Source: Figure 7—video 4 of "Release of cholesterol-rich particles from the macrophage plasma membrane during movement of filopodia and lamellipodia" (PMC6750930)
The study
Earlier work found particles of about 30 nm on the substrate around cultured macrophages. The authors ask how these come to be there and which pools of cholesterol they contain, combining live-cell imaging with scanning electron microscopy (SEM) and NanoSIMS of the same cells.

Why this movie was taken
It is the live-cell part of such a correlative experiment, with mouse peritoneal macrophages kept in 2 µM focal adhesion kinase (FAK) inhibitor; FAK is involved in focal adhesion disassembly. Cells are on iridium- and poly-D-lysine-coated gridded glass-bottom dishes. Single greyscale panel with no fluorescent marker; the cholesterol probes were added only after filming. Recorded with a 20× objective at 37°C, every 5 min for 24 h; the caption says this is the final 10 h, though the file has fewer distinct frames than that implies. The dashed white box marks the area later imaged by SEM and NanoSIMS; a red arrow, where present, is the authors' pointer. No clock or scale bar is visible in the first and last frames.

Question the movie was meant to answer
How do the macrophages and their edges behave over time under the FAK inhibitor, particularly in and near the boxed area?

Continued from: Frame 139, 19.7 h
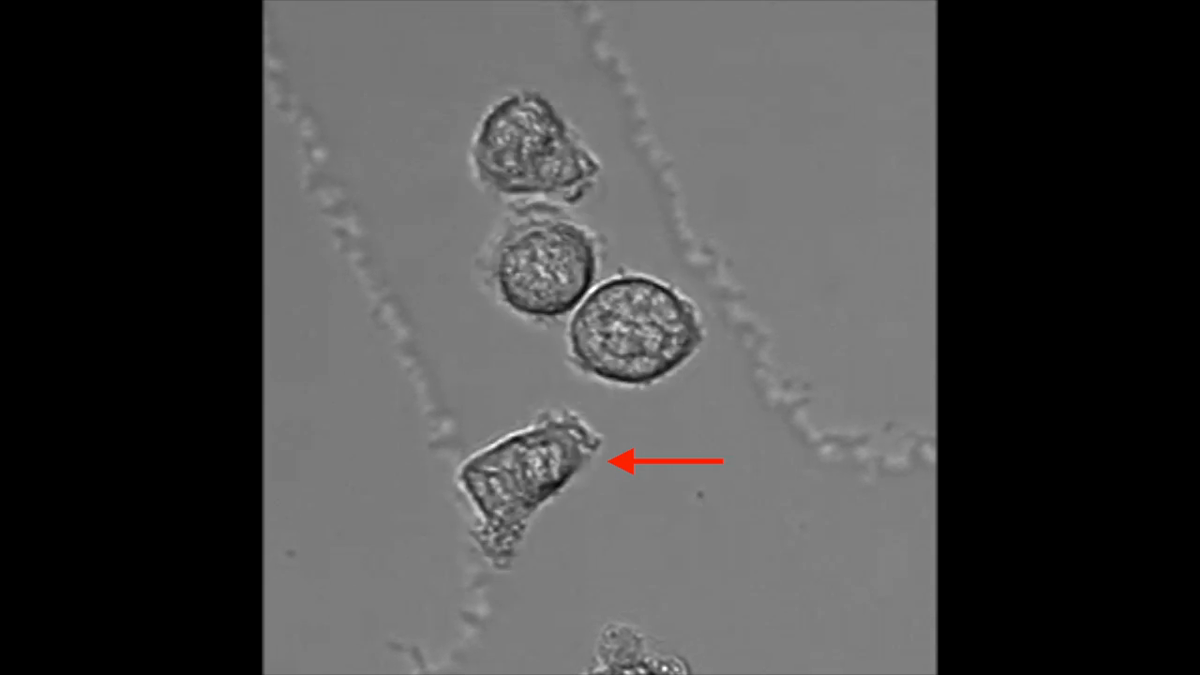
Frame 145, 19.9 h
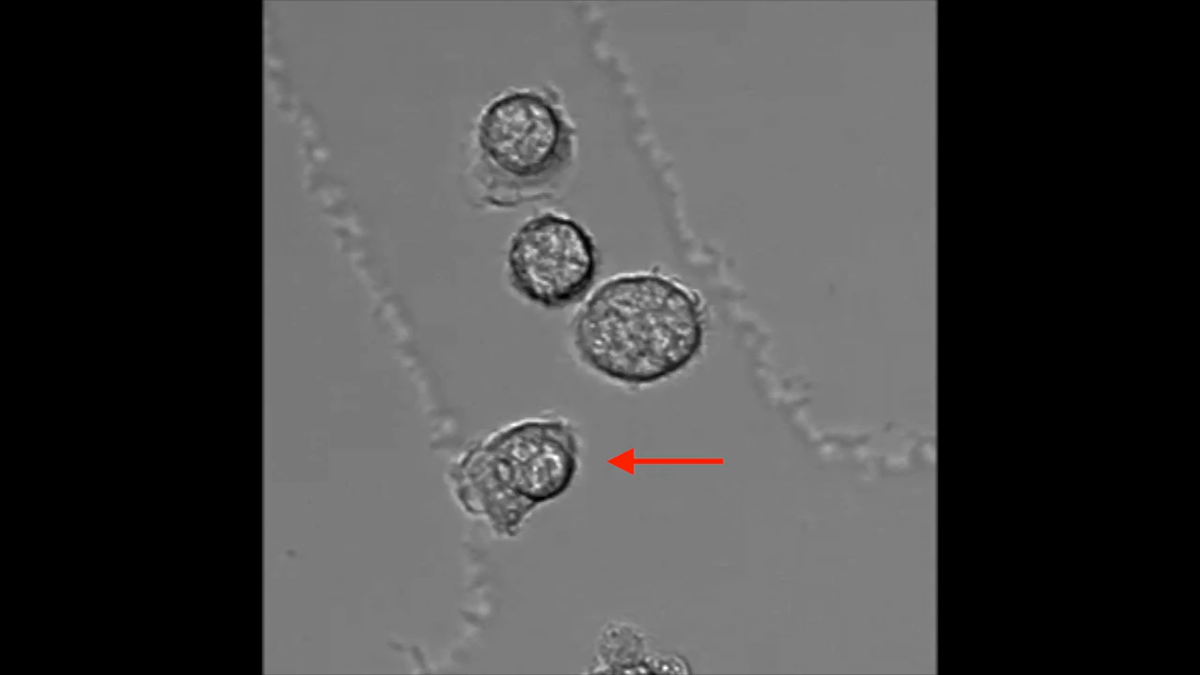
The lowest macrophage drops its arrow-side front and heaps its mass into a thick dome there, while thin membrane spreads toward the grid line. By 19.8 h the knobbly ruffle has shrunk to a smooth corner sheet and the tail to a stub. By 19.9 h a dark-rimmed, round body sits beside a flat, vesicle-filled region with looped folds at the grid line. Cortical contraction probably gathers the cytoplasm while actin assembly drives the new folds. The formerly straight upper edge now bows outward, so any tension between two anchors was brief. The small ring beside the dome could be a vacuole or a folded ruffle.

The topmost cell rounds its body but replaces its side lobe with a ragged lamella, then a smoother curved sheet facing the middle cell, so rounding and spreading coexist. The middle cell loses its fringe and contracts to a small sphere; its large neighbour trades its blunt point for short-lived frills. Vacated ground shows no resolvable residue.

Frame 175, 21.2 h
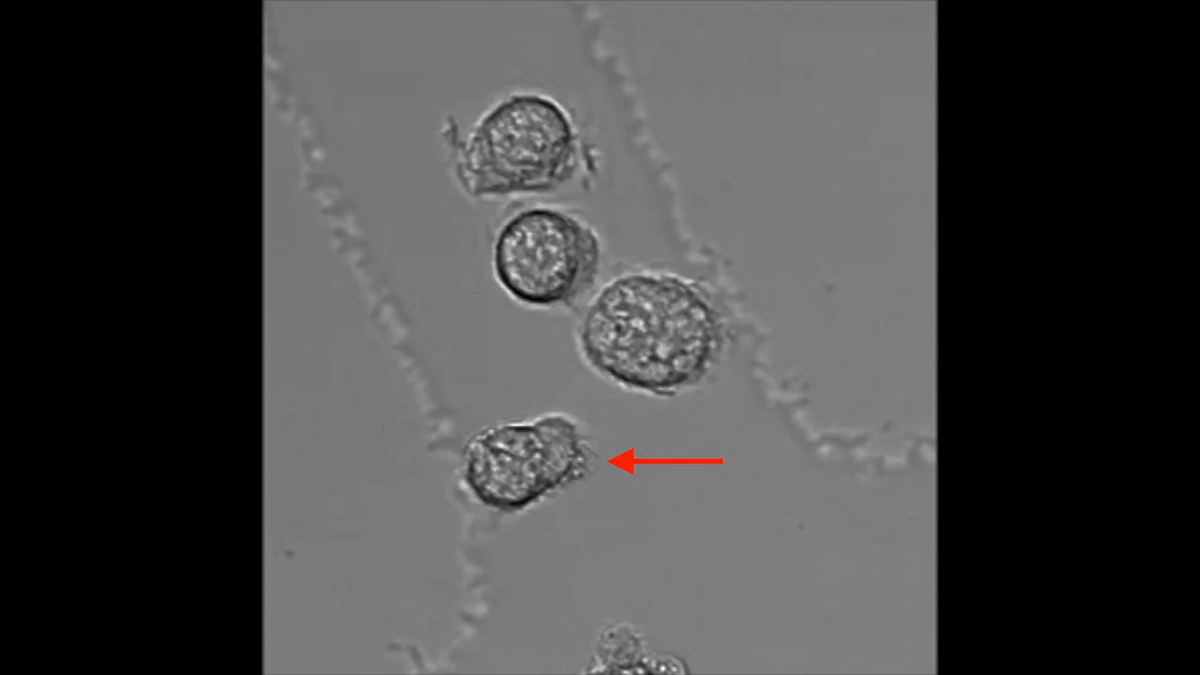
The lowest macrophage keeps alternating between its grid-line and arrow-side poles without moving far. The ring and dome are gone by 20.1 h, so the ring was more likely a transient fold than a lasting vacuole. A ragged lobe forms at the grid line at 20.3 h, a knobbly ruffle on the arrow side at 20.7 h, grid-line lobes again at 21.0 h, and a broad arrow-side lobe by 21.2 h. Competing actin-driven fronts, with contraction clearing the loser, would explain this. The new lobe's fine, spiky margin near the arrow tip could be filopodia or retraction fibres from an edge that briefly reached further; later frames may tell.

The large neighbour leaves its rounded phase, growing frills and spreading thin lamellae on opposite sides by 21.0 h, then partly withdrawing them. The middle cell touches it at 20.1 h, broadens smoothly, then raises a crescent lamella facing it. The ragged pieces flanking the topmost cell are probably ruffled edges of thin lamella, though attachment is unclear.

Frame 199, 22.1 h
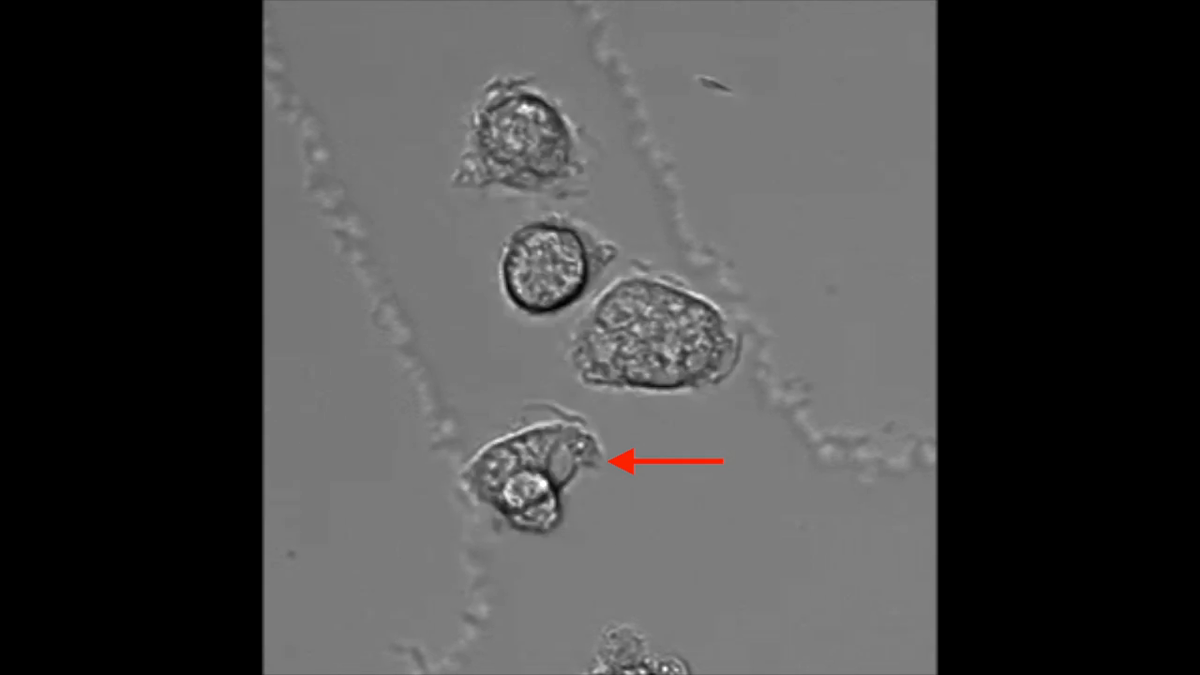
The lowest macrophage keeps switching fronts, then holds a more lasting internal architecture. The spiky arrow-side margin is smooth by 21.3 h, so those spikes, whether filopodia or retraction fibres, released quickly; a broad fold with a spike rises instead on the side facing the large neighbour. At 21.4 h the body is smaller and a ragged, folded mass lies beyond its lower end. By 21.5 h the mass is blurred, has shifted sideways and lies below an intact, sharp cell margin, and it is gone by 21.6 h. It is most likely material drifting past above the focal plane, though a lifted veil cannot be excluded. The cell's own protrusion at that time is a ragged lobe over the grid line, which is soon drawn in.

A bright, dark-rimmed round body then appears and persists in each image to 22.1 h, first toward the grid-line end, then on the arrow side at 22.0 h, and finally at the lower margin with a granular lobe beneath. It is probably cytoplasm heaped up by contraction or a large vacuole; a phagosome holding that mass is possible, but no engulfment is seen. Its persistence makes a brief fold less likely here. The pale compartment nearby recurs in several images, suggesting a vacuole or flat lamella.

The middle cell twice spreads and withdraws a lamella facing its large neighbour, which finally flattens behind thin, curved ruffles. No residue is resolvable.

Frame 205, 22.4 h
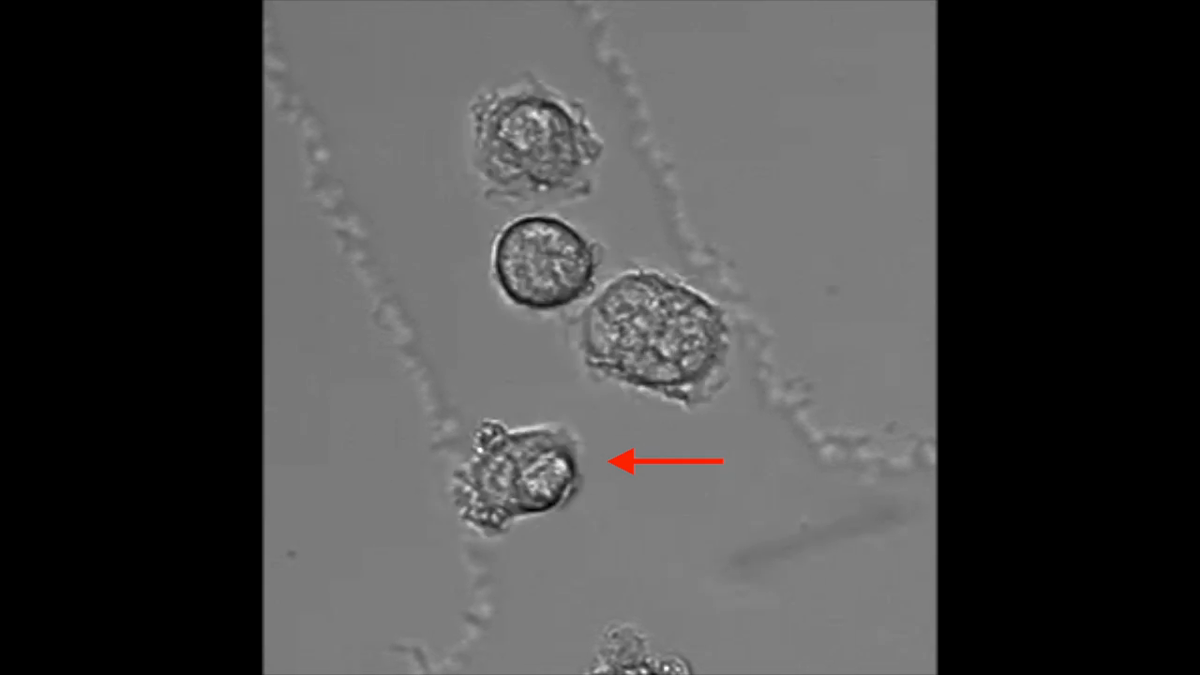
The lowest macrophage reverses polarity again, gathering its thick mass on the arrow side while new protrusions form at the grid line. At 22.3 h it still has folds near the arrow but has already pushed a pointed lobe to the grid line. By 22.4 h the arrow-side edge has pulled back and two knobbly clusters, probably actin-rich ruffles, crowd the opposite side. Contraction of the losing edge alongside actin assembly at the new one would explain this swap.

The bright, dark-rimmed body survives but moves from the lower margin to the arrow-side edge. That fits the thick cell body heaped behind a new front, though a mobile vacuole or phagosome remains possible. The pale compartment is no longer distinct, which favours a flat lamella or transient fold over a lasting vacuole.

The topmost cell rounds, keeping a ragged side lobe, then replaces it with a broader skirt. The middle cell briefly ruffles and becomes smoothly round; its large neighbour loses its curved ruffles, then raises a lower fold. The vacated ground near the arrow shows no resolvable residue.

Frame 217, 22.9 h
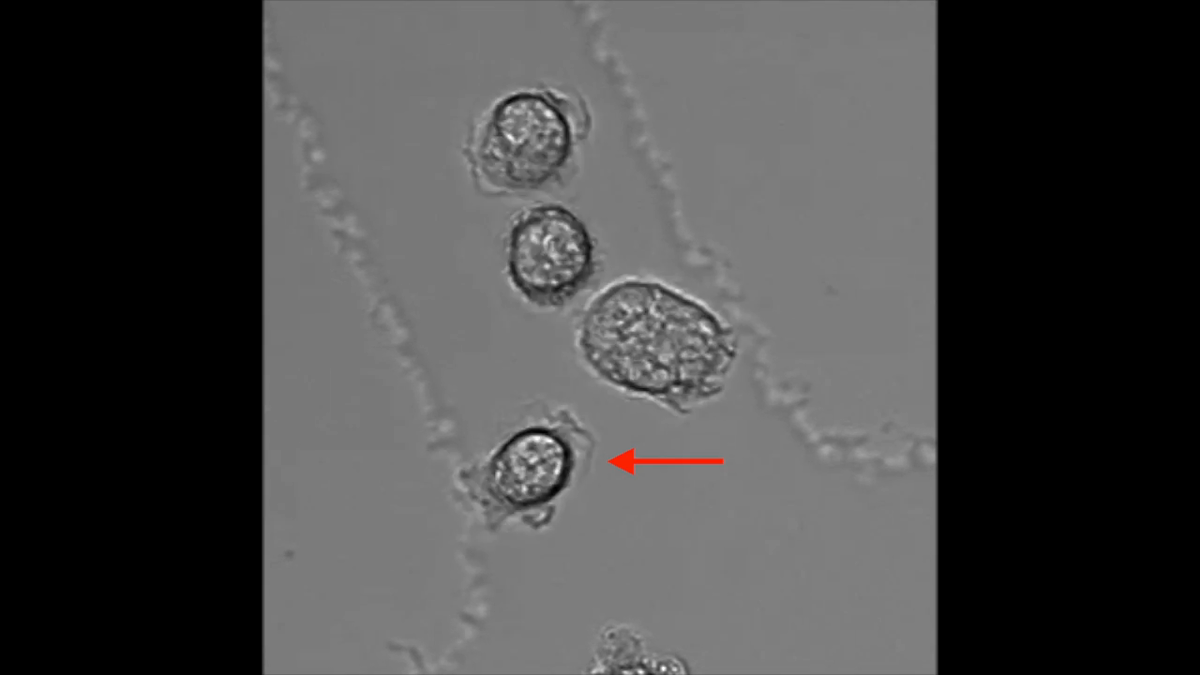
The lowest macrophage gathers its cytoplasm into a compact dome, spreads toward the grid line, then gathers it again, keeping thin membrane at both poles. The knobbly clusters are lost within about 10 minutes. The bright, dark-rimmed region then enlarges to occupy most of the cell, shrinks beside a granular grid-line lobe at 22.8 h, and enlarges again by 22.9 h. This reversible change and its granular interior strongly favour heaped cell body over the vacuole or phagosome I kept open. Cortical contraction probably rounds the body while weaker, actin-driven veils persist around it, including one near the arrow.

The topmost cell does likewise, replacing ragged lobes with a round body inside thin, curved veils. Fine strands briefly span the gap between the middle cell and its large neighbour, but are gone by 22.8 h; whether retraction fibres or lamella, they left nothing resolvable. The middle cell then fringes its lower side and partly withdraws it, while the large cell renews folds at one lower corner, a more persistent protrusion site.

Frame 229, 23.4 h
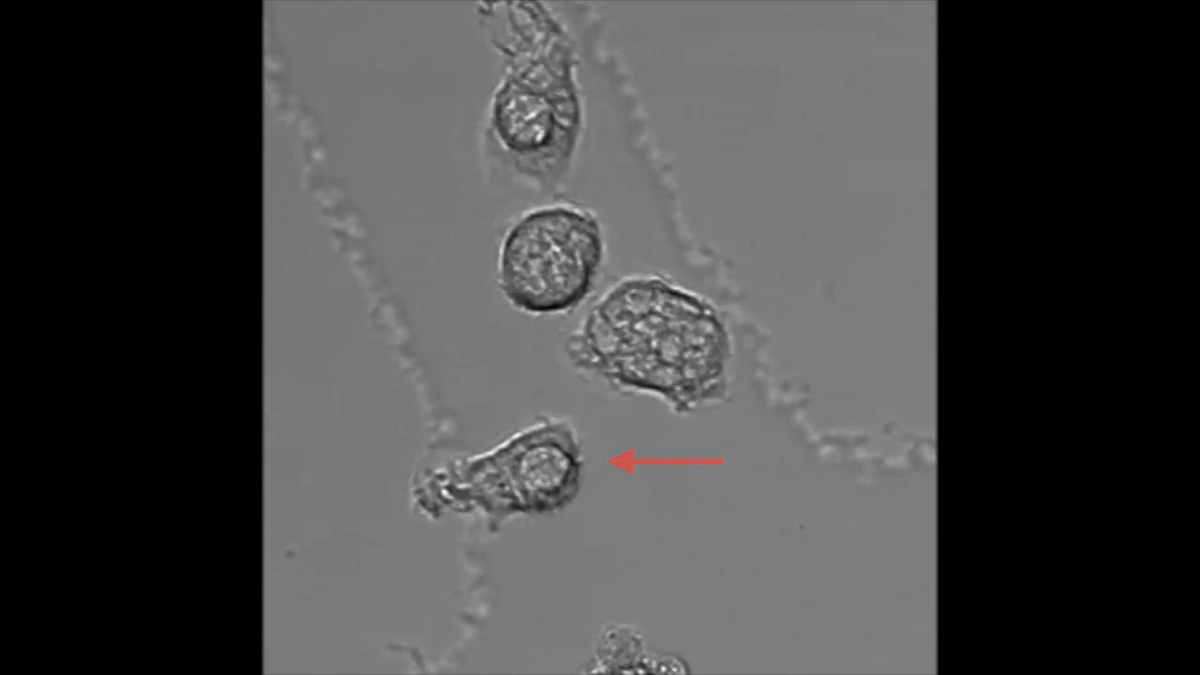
The lowest macrophage turns its compact dome into one long protrusion, building outward from the grid-line pole over roughly 20 minutes. Its arrow-side veil mostly withdraws by 23.1 h while looped folds grow at the grid line. These become ragged by 23.3 h, and by 23.4 h a tapered arm with a knobbly tip crosses the line. The rounded cell body stays near the arrow, so this is stretching, not net migration. Actin assembly probably drives the tip, while adhesion or slow contraction at the rear may hold the body back.

The topmost cell extends a thick, folded arm away from the middle cell between the last two frames, although another cell arriving from above could contribute. The middle cell loses its fringe and broadens smoothly, probably flattening. The large neighbour's lower corner swells into a rounded, bleb-like lobe, then shrinks to a granular stub. Its round compartment facing the middle cell disappears by 23.4 h, so it could be a vacuole or fold. No shed material is resolvable.

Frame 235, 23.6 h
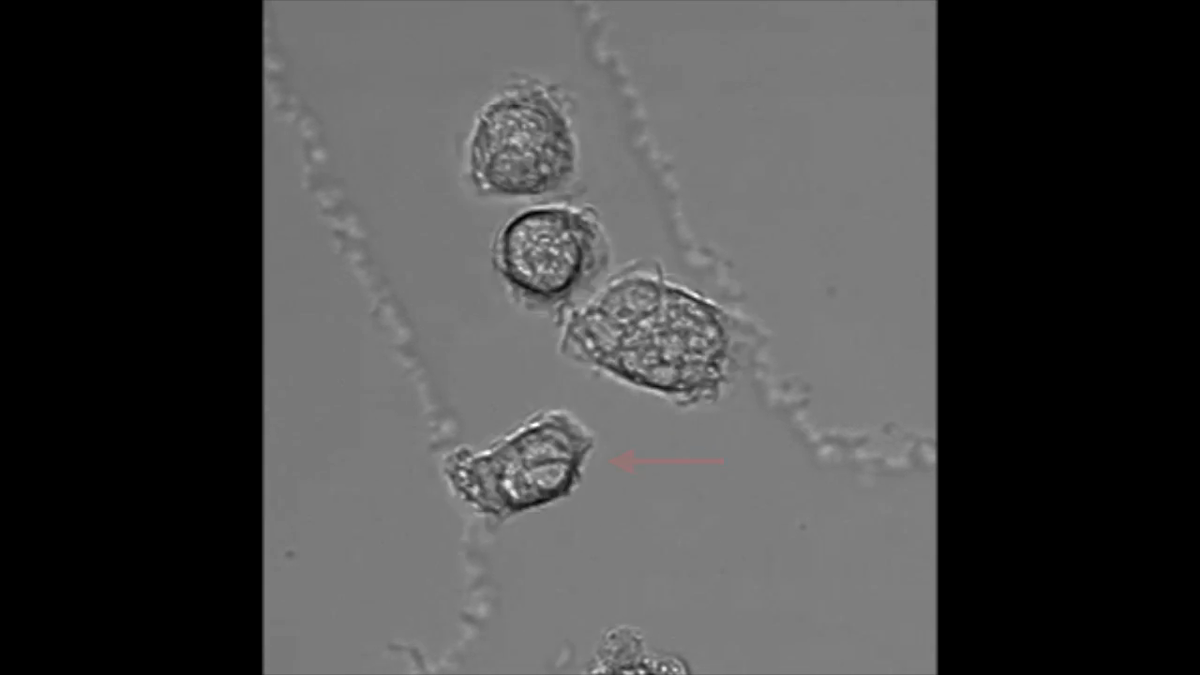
The lowest macrophage takes back its long arm within about one frame interval, so crossing the grid line did not become migration. By 23.5 h only a blunt, granular lobe remains at the line, and by 23.6 h it has become a knobbly cluster while a thin, pointed veil extends toward the arrow. Contraction probably recovered the arm, with actin assembly rebuilding both edges. The round body now carries curved ridges, more likely folded membrane than separate vacuoles.

The topmost cell's thick extension also disappears, leaving a wavy strand apart from its upper margin at 23.5 h that is gone by 23.6 h. It could be the rim of a very thin lamella or a briefly stranded piece. The middle cell gathers into a dark-rimmed dome inside new veils. Its large neighbour throws out spikes, then a thin curved sheet and a fine, straight projection or fold, nearly closing the gap between them. The vacated ground shows no resolvable residue, which does not exclude 30 nm particles.

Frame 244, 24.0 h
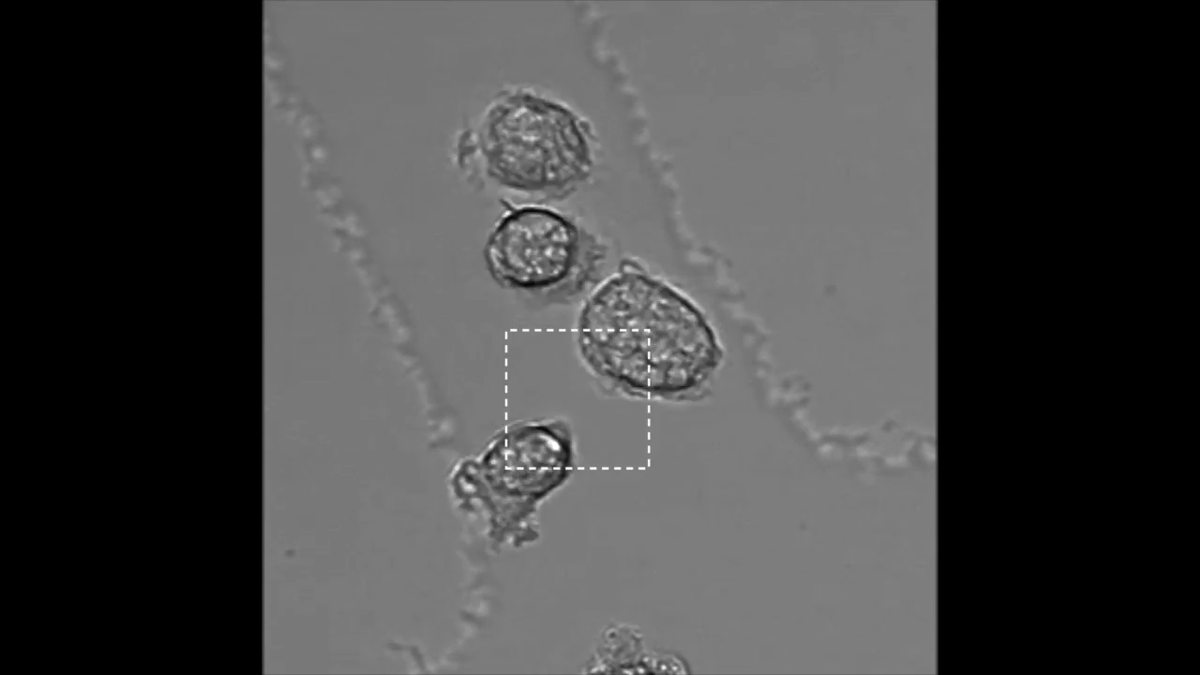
The lowest macrophage makes one last sortie into the boxed ground, then withdraws most of the thin membrane that made it. At 23.7-23.8 h a folded, spiky lamella reaches well into the box, to about where the arrow pointed. By 23.9 h that side is smooth and blunt with only a narrow veil, while a lobe grows from the opposite end. The cell finishes as a compact dome partly inside the box's corner, with looped and ragged folds outside it. Actin assembly probably drove the lamella and contraction recovered it; whether the lamella touched the substrate or passed just above it cannot be told here.

The large neighbour loses its straight projection, more likely a fold than a lasting fibre, and briefly fringes the box from the other side. The upper two cells keep shifting their veils.

The box thus holds two living cell edges and recently vacated ground. No residue is resolvable, so SEM must test for 30 nm particles. Edges remain active to the end under the inhibitor, but partial adhesion defects cannot be excluded.

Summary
Macrophages explore by pushing out actin-driven lamellae, gripping the substrate through integrin adhesions, and recovering membrane by contraction and adhesion release. In FAK inhibitor, these cells kept protruding and withdrawing from 14.0 to 24.0 h while barely travelling. The lowest macrophage was the most active, yet its centre stayed within about half a cell length of where it began. It repeatedly covered and vacated the ground by the arrow, contracted to a small body (17.7 h), and then alternated between its arrow-side, lower and grid-line poles. Its boldest extensions, a wedge at 19.6 h and an arm across the grid line at 23.4 h, were each largely retracted by the next image (19.7 and 23.5 h). It ended as a compact dome with folds outside the box. The upper two cells repeatedly rounded and respread their lamellae. The large neighbour was slightly spread at first, round and quieter from about 15.5 to 20 h, then ruffled and flattened. Competing actin fronts, cleared by actomyosin contraction, probably explain the reversals, though neither actin nor myosin was labelled.

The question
The movie partly answers the question. Edges stay dynamic under the inhibitor: most fronts are replaced within one or two images, with little net displacement (compare 14.0, 17.0, 19.7, 22.4 and 24.0 h). The boxed ground was not visited only at the end. The arrow tip lies inside the later box, and in every image before the box is drawn the lowest cell already covered a changing part of it, roughly a tenth to a third, while the large neighbour held about a fifth. Its arrow-side front swept this ground many times (for example 15.6, 16.0, 18.6 and 19.7 h), entered again at 23.7-23.8 h and had largely withdrawn by 23.9 h. The ground between the two cells at 24.0 h therefore includes much-revisited substrate as well as ground never visibly covered.

This field has no untreated cell. In the study's companion vehicle movie, a macrophage keeps long, spread arms throughout while their tips extend and retract; the cells in both inhibitor movies of this experiment are more compact, so the drug may limit stable spreading rather than protrusion. Those are a few chosen cells, and wider fields contain round and elongated cells in both conditions. The movie cannot show adhesion release directly, nor 30 nm particles; nor can it tell a lamella that touched the substrate from one lifted just above it. Times are uncertain too: there are 82 distinct images, which at 5 min each would span about 6.75 h rather than 10 h, so real intervals may be about a third shorter than labelled.

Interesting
1. The lowest macrophage repeatedly reverses polarity without migrating (19.6-19.7, 22.3-22.4, 23.4-23.6 h). In spreading fibroblasts, FAK depletion prevents a stable rear and leaves two opposed protruding regions (PMC7463699), which resembles the two-pole behaviour here; adhesions too weak to hold a new front could also cause it. I am confident of the reversals, not the cause. Film untreated and washout cells with actin and paxillin markers, and perturb myosin.

2. The bright, dark-rimmed region enlarges and shrinks reversibly (22.4-22.9 h), and probably is heaped cell body rather than a vacuole. The smooth bulge at 17.2-17.3 h differs and looks more like a bleb. I am fairly confident of the first, less so of the second. Confocal volume imaging with membrane and fluid-phase dyes would distinguish them.

3. Neighbouring cells differ: the large one stayed round for hours while the lowest kept ruffling, then became active after about 20 h. This could reflect differences in macrophage state or adhesion, or chance. The contrast is clear, but four cells are few. Track many cells, score edge activity and substrate contact (for example by interference reflection), then compare how often each patch was covered with its particle density by SEM.

